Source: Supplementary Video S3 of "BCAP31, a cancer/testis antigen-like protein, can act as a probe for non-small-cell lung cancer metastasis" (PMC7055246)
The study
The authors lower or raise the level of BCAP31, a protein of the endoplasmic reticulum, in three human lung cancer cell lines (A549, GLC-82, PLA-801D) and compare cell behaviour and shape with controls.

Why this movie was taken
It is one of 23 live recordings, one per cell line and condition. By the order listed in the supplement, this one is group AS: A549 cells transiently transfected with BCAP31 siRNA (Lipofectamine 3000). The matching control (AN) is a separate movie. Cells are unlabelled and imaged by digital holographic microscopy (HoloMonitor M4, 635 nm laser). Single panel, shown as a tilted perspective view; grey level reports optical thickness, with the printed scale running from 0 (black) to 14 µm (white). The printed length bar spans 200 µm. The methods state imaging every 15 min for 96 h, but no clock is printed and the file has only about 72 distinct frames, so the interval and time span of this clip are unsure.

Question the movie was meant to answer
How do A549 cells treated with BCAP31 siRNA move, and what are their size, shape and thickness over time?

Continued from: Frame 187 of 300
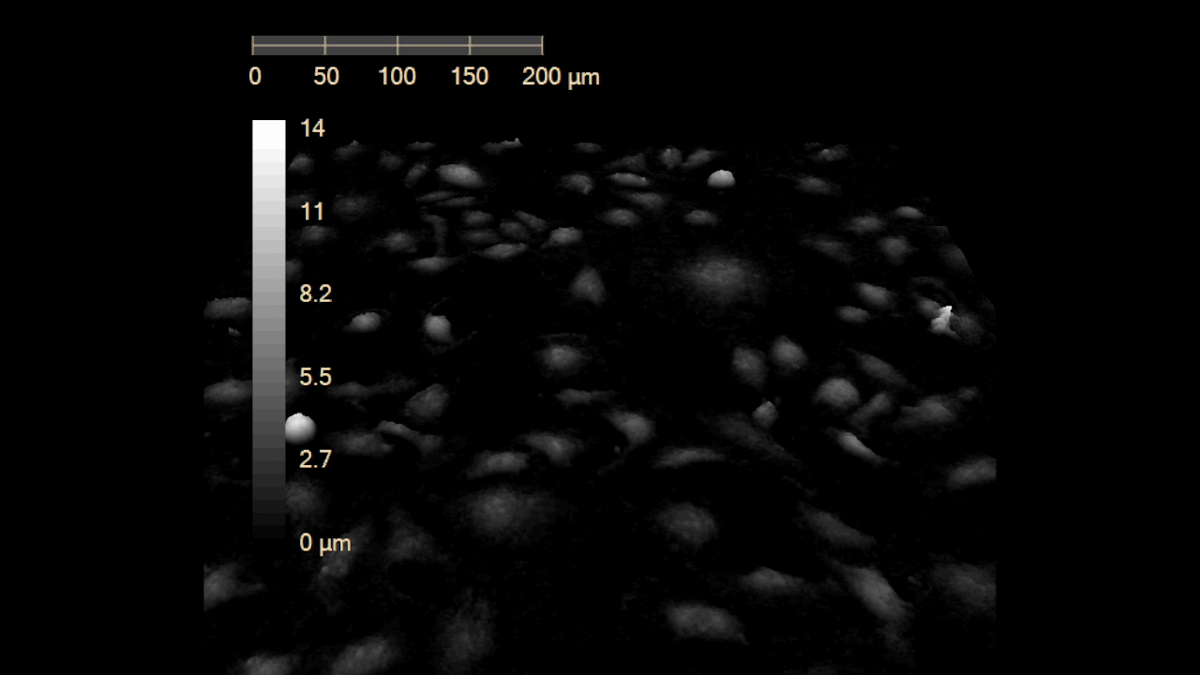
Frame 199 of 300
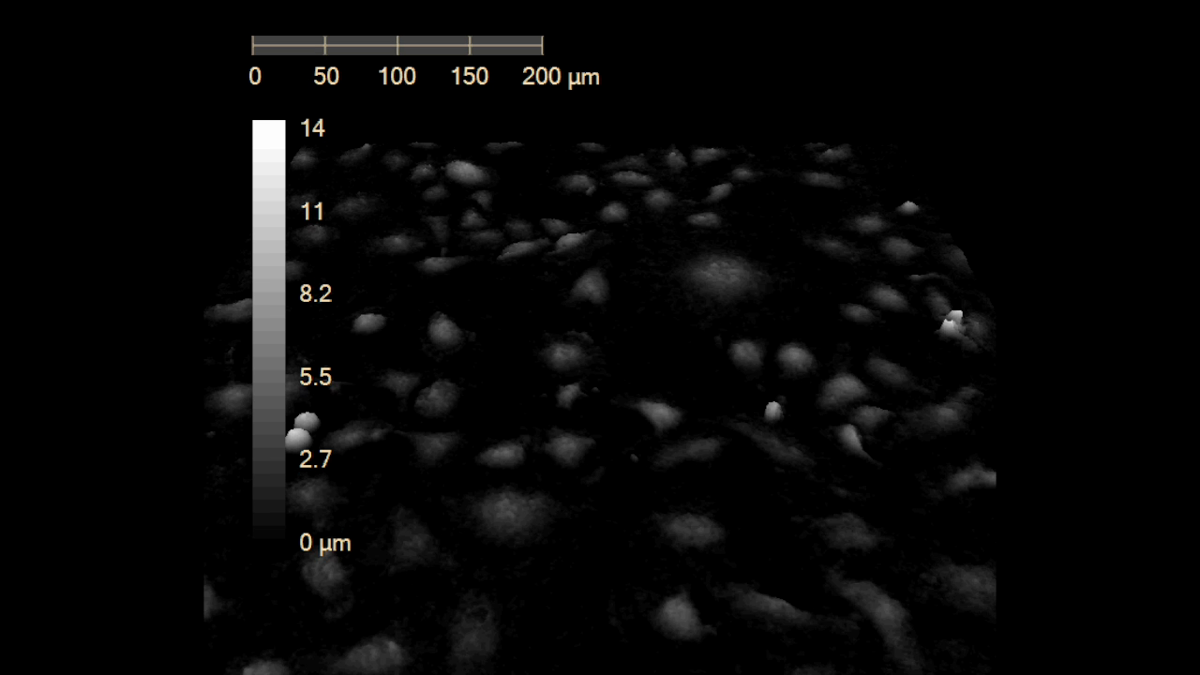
Both cells suspected of entering mitosis divide, confirming those readings. Each sphere, one in the left-hand group and one at the back, has become two round daughters by the first new recording. By the second, the back pair has moved apart and thinned to about its neighbours' thickness, while the left pair is still round and thick. Respreading after cytokinesis therefore varies between sister pairs, probably with how fast cortical tension falls and adhesions re-form.

Compaction elsewhere has other causes. One compact cell behind the left group thins and broadens undivided, so it was probably contracted. The front cell, broad at the start, gathers into a thick dome with a short point, so its recovery again did not last. The small body between the right-centre cells shrinks into a thicker oval; its small footprint suggests dying or detaching more than mitosis, though neither is proven.

Spread cells keep remodelling: the central wedge leaves its trailing strand behind, shifts away and thickens, while a spindle at the right bends into a thick body with a trailing tail. The jagged body still does not flatten.

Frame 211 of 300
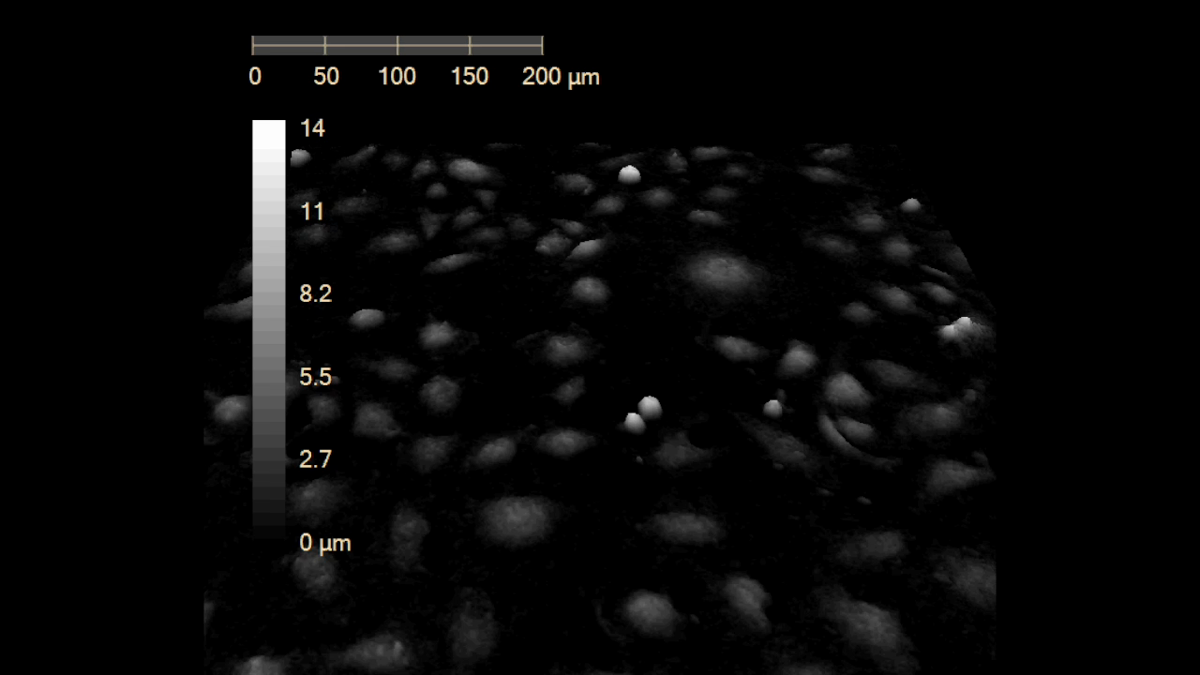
The central cell that had lost its tail goes through mitosis: in the first new recording the wedge has become a smooth sphere near the top of the scale, and by the second it is two round, thick daughters. Its earlier tail loss, which I read as part of crawling, may therefore have been the start of pre-mitotic retraction. The left-hand daughters are no longer thick by the first new recording, so their slower respreading was only a short delay. A cell at the back centre rounds up in the last recording, probably entering mitosis, but has not split.

At the right, the tailed spindle stretches into a thin crescent around its neighbour, probably guided by the neighbour's edge, although the halo hides whether they touch. Near the front, an elongated spindle shortens and thickens, while the thick front cell loses its point and broadens slightly. The small right-centre body stays compact and undivided, still favouring death or weak attachment. The jagged body looks lower and broader, but has not produced clear spread daughters.

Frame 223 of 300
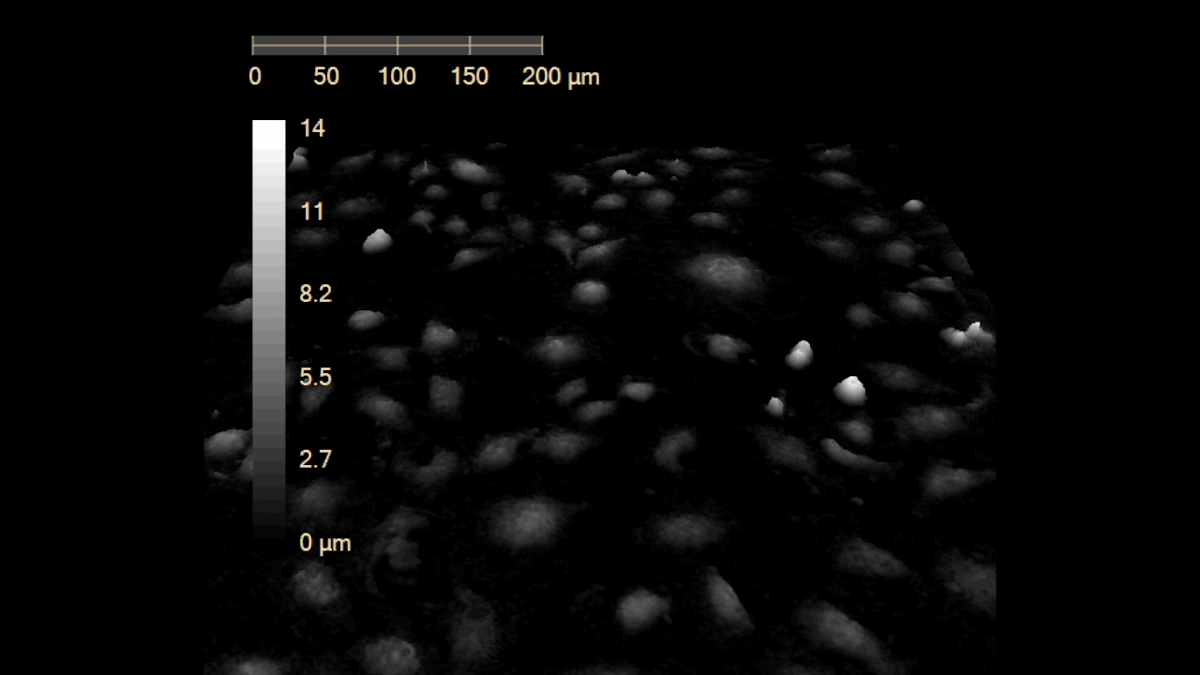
Mitosis continues in this siRNA-treated culture. The back-centre sphere divides by the first new recording, confirming that its rounding was mitotic, and its daughters are lower and farther apart by the second. The central daughters lose much of their thickness in one recording and are low, elongated and separate by the next, as expected when cortical tension falls and adhesions re-form.

Two neighbouring right-centre cells, both moderate domes before, probably enter mitosis: each gathers into a thick body, then one narrows and looks two-lobed, perhaps starting cytokinesis, while the other becomes a compact sphere near the top of the scale. A third cell, at the back left, rounds up only in the last recording.

The crescent-shaped cell retracts its upper arm and thickens into a short, curved rod, so its wrapping around the neighbour was temporary. The front spindle sharpens into a wedge, while the front cell stays thick with a short point again. The small right-centre body and the jagged one still neither spread nor yield spread daughters.

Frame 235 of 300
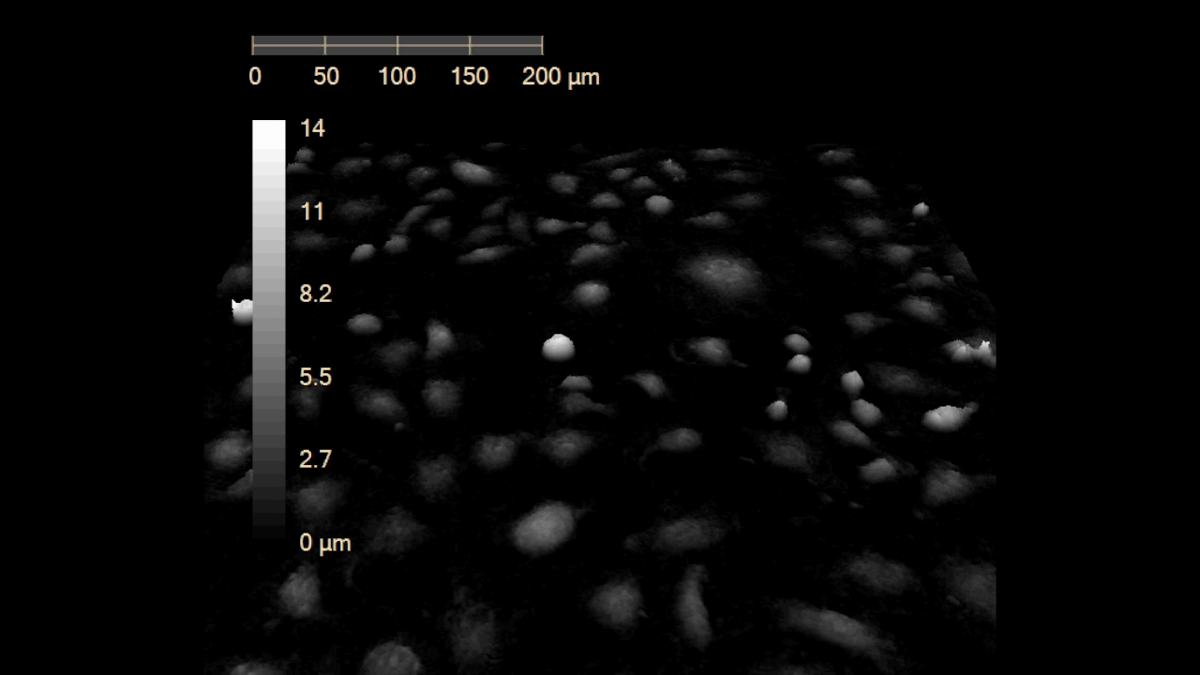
Both right-centre cells complete mitosis, confirming that the two-lobed one was in cytokinesis. Each has become two daughters by the first new recording. By the next, the first pair has moved slightly apart and the second is more angular, but all four remain fairly thick, so respreading has only begun. The back-left cell stays rounded for one recording, then two lower bodies occupy its place, probably its daughters.

New cells are contracting. In the centre, a spread cell becomes a smooth sphere near the top of the scale only in the last recording, probably entering mitosis. At the right, a broad, flat cell gathers into a thick body with a remaining point, and the large front-centre dome becomes a thicker oval; either could be early rounding. At the far left edge, a low, spread cell becomes a very tall, ragged body; it is partly hidden, so mitosis and death are both possible.

The curved rod apparently shortens into an oval and leaves its neighbour, while the front cell loses its point and flattens, so its adhesion still fluctuates. The small right-centre body and the jagged one still do not spread.

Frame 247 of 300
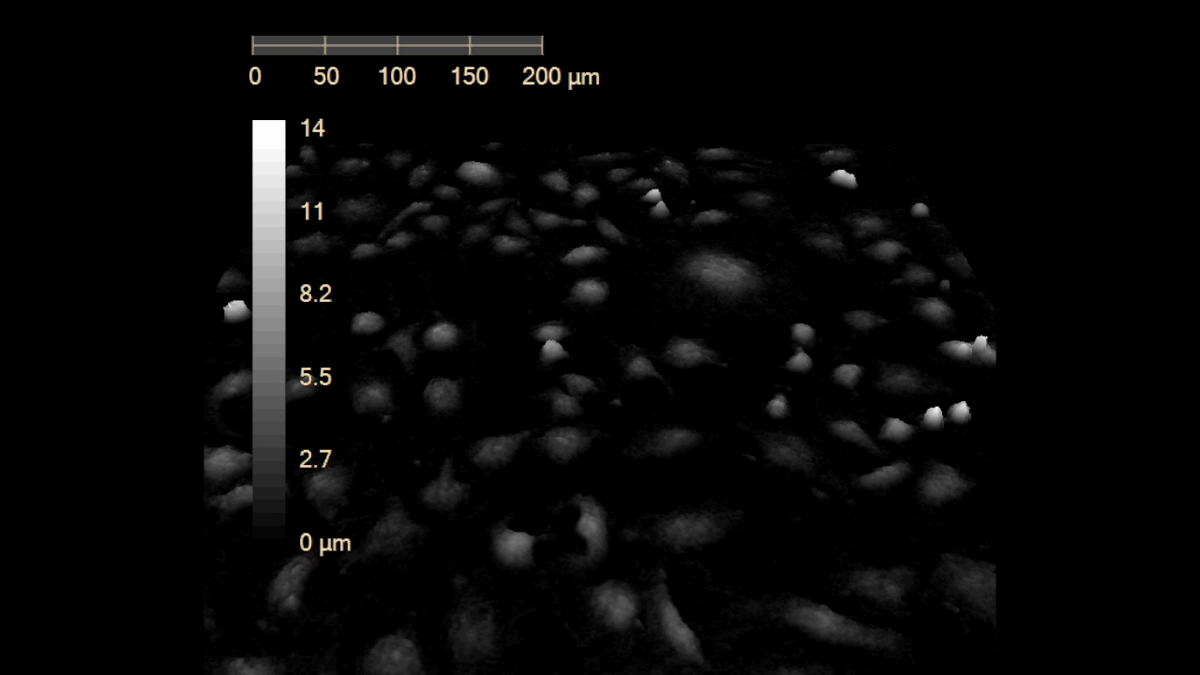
Four cells complete mitosis in this interval, including all three I noted contracting. The large front-centre dome gathers into a much thicker, two-lobed body in the first new recording, consistent with late anaphase or cytokinesis. By the second it is two well-separated, thinner daughters, one crescent-shaped. Their wide separation suggests quick adhesion and outward spreading, though dark gaps along their facing edges may hide thin lamellae or a remaining bridge.

The central sphere has split by the first new recording; one daughter then thins before the other, so respreading can differ even between sisters. The pointed right-hand cell rounds completely, then gives two thick daughters, and a moderately thick back-centre cell does the same. Another at the back right thickens strongly, probably entering mitosis, but has not split.

The earlier right-centre daughters move apart, and the second pair thins faster than the first. The front spindle lengthens, probably by protruding at its tapered end. The small right-centre body and the jagged one still do not spread.

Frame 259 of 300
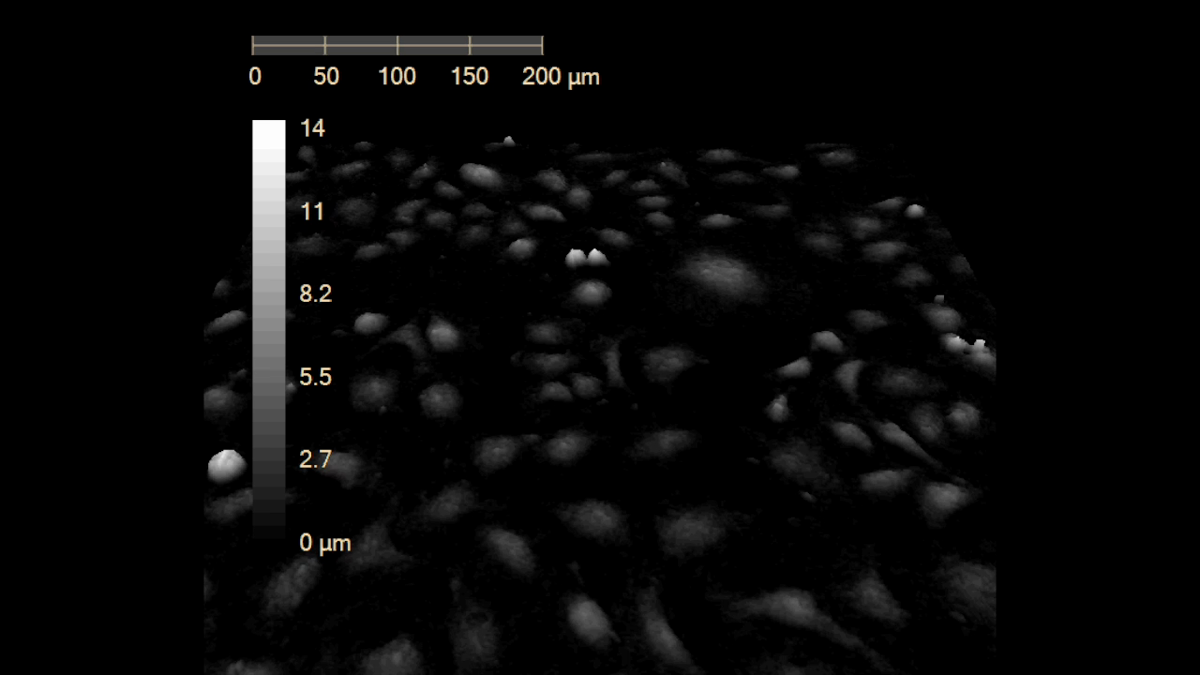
Mitosis and rapid respreading continue in this siRNA-treated culture. A back-centre dome rounds into a sphere near the top of the scale in the first new recording, and by the second it has become two thick daughters. At the near left edge, a domed cell also gathers into a large, thick sphere, probably entering mitosis, but it stays unsplit. The thick back-right cell divides: in the first new recording it is replaced by two lower bodies in line, one with a long, thin extension, and by the second these lie roughly 90 µm apart as small, flat cells. Such wide separation suggests that each daughter regained adhesion quickly and crawled away from the other.

Earlier daughters lose height together: the front-centre crescent becomes a low oval within one recording, while its sister thins and elongates, so the crescent was a brief stage of respreading. The central and right-hand pairs also flatten, as falling cortical tension and new adhesions would allow. The ragged cell farther back on the left edge lowers into a spread spindle, so it was not dying; any sister is hidden.

A central cell narrows into a thin, curved strip beside its neighbour. The front cell elongates again, fitting fluctuating adhesion, whereas the small right-centre body and the jagged one still do not spread.

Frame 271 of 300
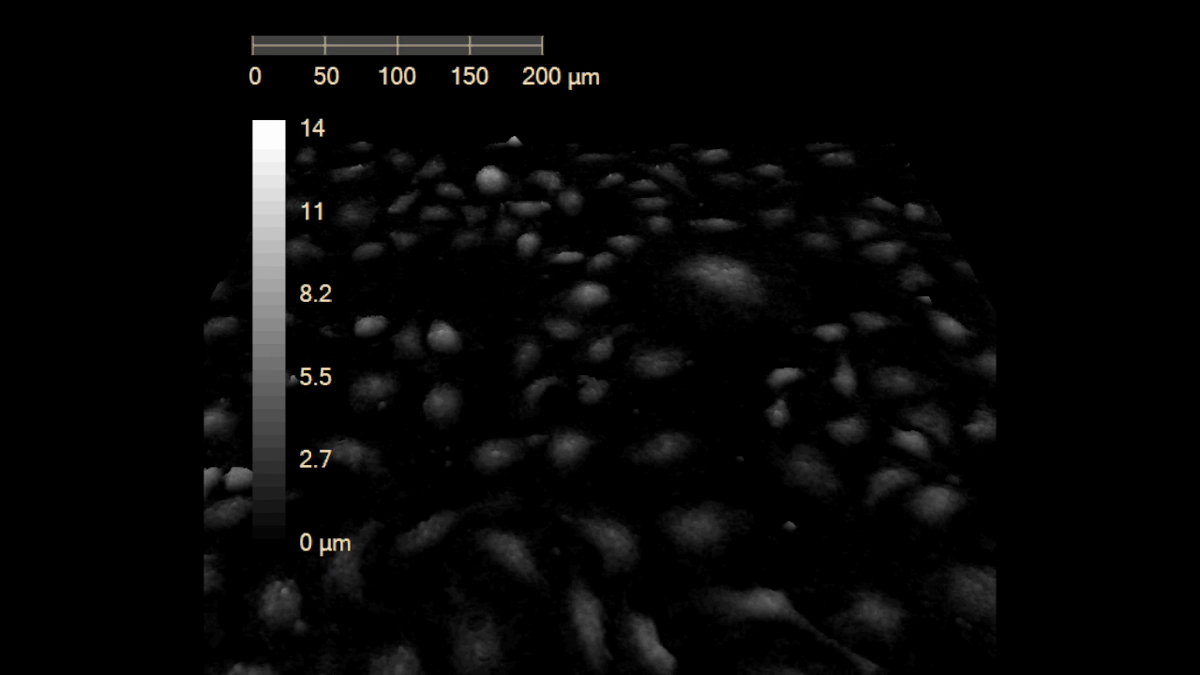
The near-left sphere completes mitosis, confirming its rounding was mitotic. It has become two thick, closely apposed daughters by the first new recording, which by the second sit farther apart and lower. The back-centre pair respreads quickly: both daughters lose most of their height in one recording and then lie low and elongated, fitting falling cortical tension and renewed adhesion. At the back left, a large domed oval draws in to a rounder outline in the last recording, but it reads only about 8 µm, against 11 to 13 µm for most mitotic spheres here. This dome has been that thick before without dividing, so contraction fits at least as well as mitotic entry.

Spread cells remodel in opposite directions. The thin central strip apparently shortens into a small body with a short arm, and a right-hand spindle pulls into a thicker one, probably by myosin contraction. Near the left front, a three-pointed cell narrows along one axis. The front cell lengthens and thins again, still attached.

The jagged body persists for one recording, then is no longer recognisable near the right edge. It may have detached, left the field or flattened, so its fate is unresolved. The small right-centre body still does not spread.

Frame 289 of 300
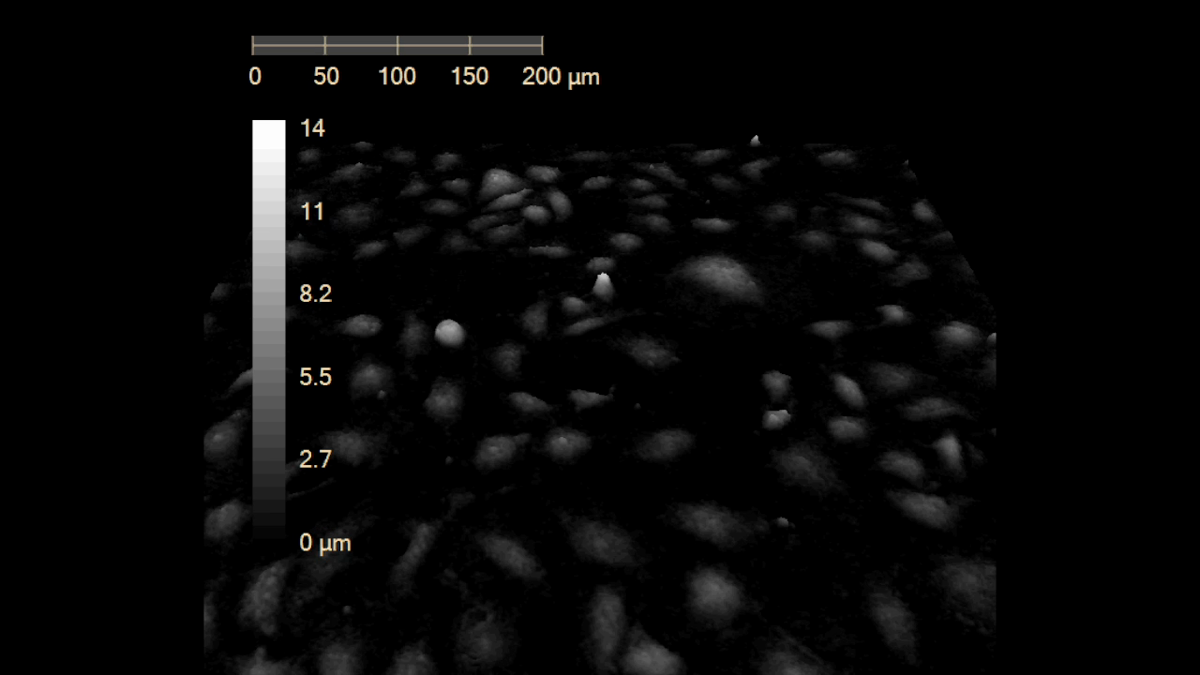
The back-centre dome, the compact central cell present from the start, divides. It gathers from about 6 µm to a sphere of 9 and then 11 µm over two recordings, and in the last two new bodies take its place. One is a tall, narrow peak still near 10 µm, the other, just in front of it, is a low cell about half as thick. The tall sister has not relaxed, perhaps from delayed adhesion or blebbing, although a phase error could add height.

The back-left dome broadens into an angular body without splitting, so its earlier rounding was not followed by division; the elongated cells pressed beside it appear to be existing neighbours. On the left, the long-lived compact cell behind the group becomes a smooth sphere only in the last recording, probably entering mitosis.

The long-tailed front cell loses its tail and gathers into a thick dome. Myosin-driven retraction after rear release explains this, but early rounding is possible.

At the right, spread cells elongate and turn around each other. One small right-centre cell briefly curls toward its companion, then compacts; the companion stays thick and irregular, so adhesion there remains poor. The very broad cell farther back hardly moves.

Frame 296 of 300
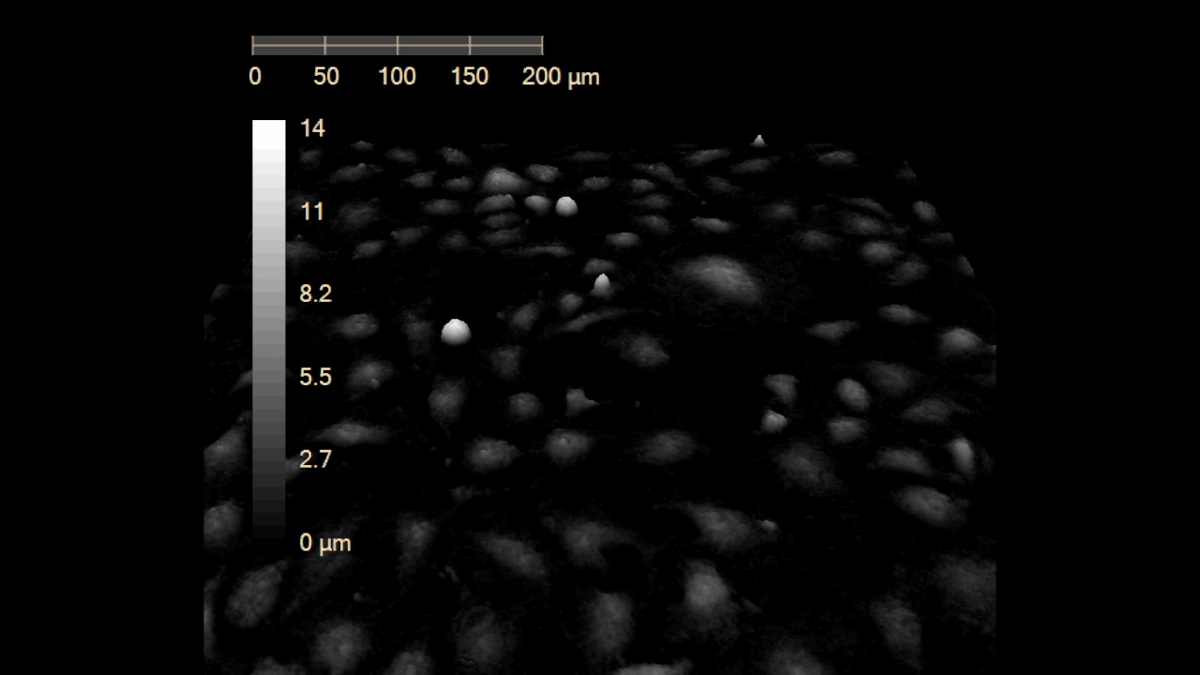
Mitotic entry continues to the end of the movie in this siRNA-treated culture. The left-hand sphere is still unsplit but has thickened from about 9 to nearly 13 µm, suggesting that it was still rounding up, probably as cortical tension and internal pressure build. At the back left, the curved cell at the edge of the crowded group has gathered from about 5 µm into a tall, smooth sphere near 11 µm in a single new recording. It is probably entering mitosis too, though neither outcome is visible yet. The cells pressed together beside it loosen into separate elongated bodies.

The two back-centre sisters stay unequal: the low one remains thin and clear of the other, while the tall one keeps its narrow peak. Division is therefore complete, but one daughter is slow to respread, or perhaps blebbing or dying. The front dome that lost its tail narrows a little without rounding, so contraction fits better than early mitosis.

Spread cells still remodel: one at the left stretches sideways into a spindle, while a rod nearer the front shortens and broadens. The small right-centre pair stays compact. Without the control, none of this shows what BCAP31 loss changes.

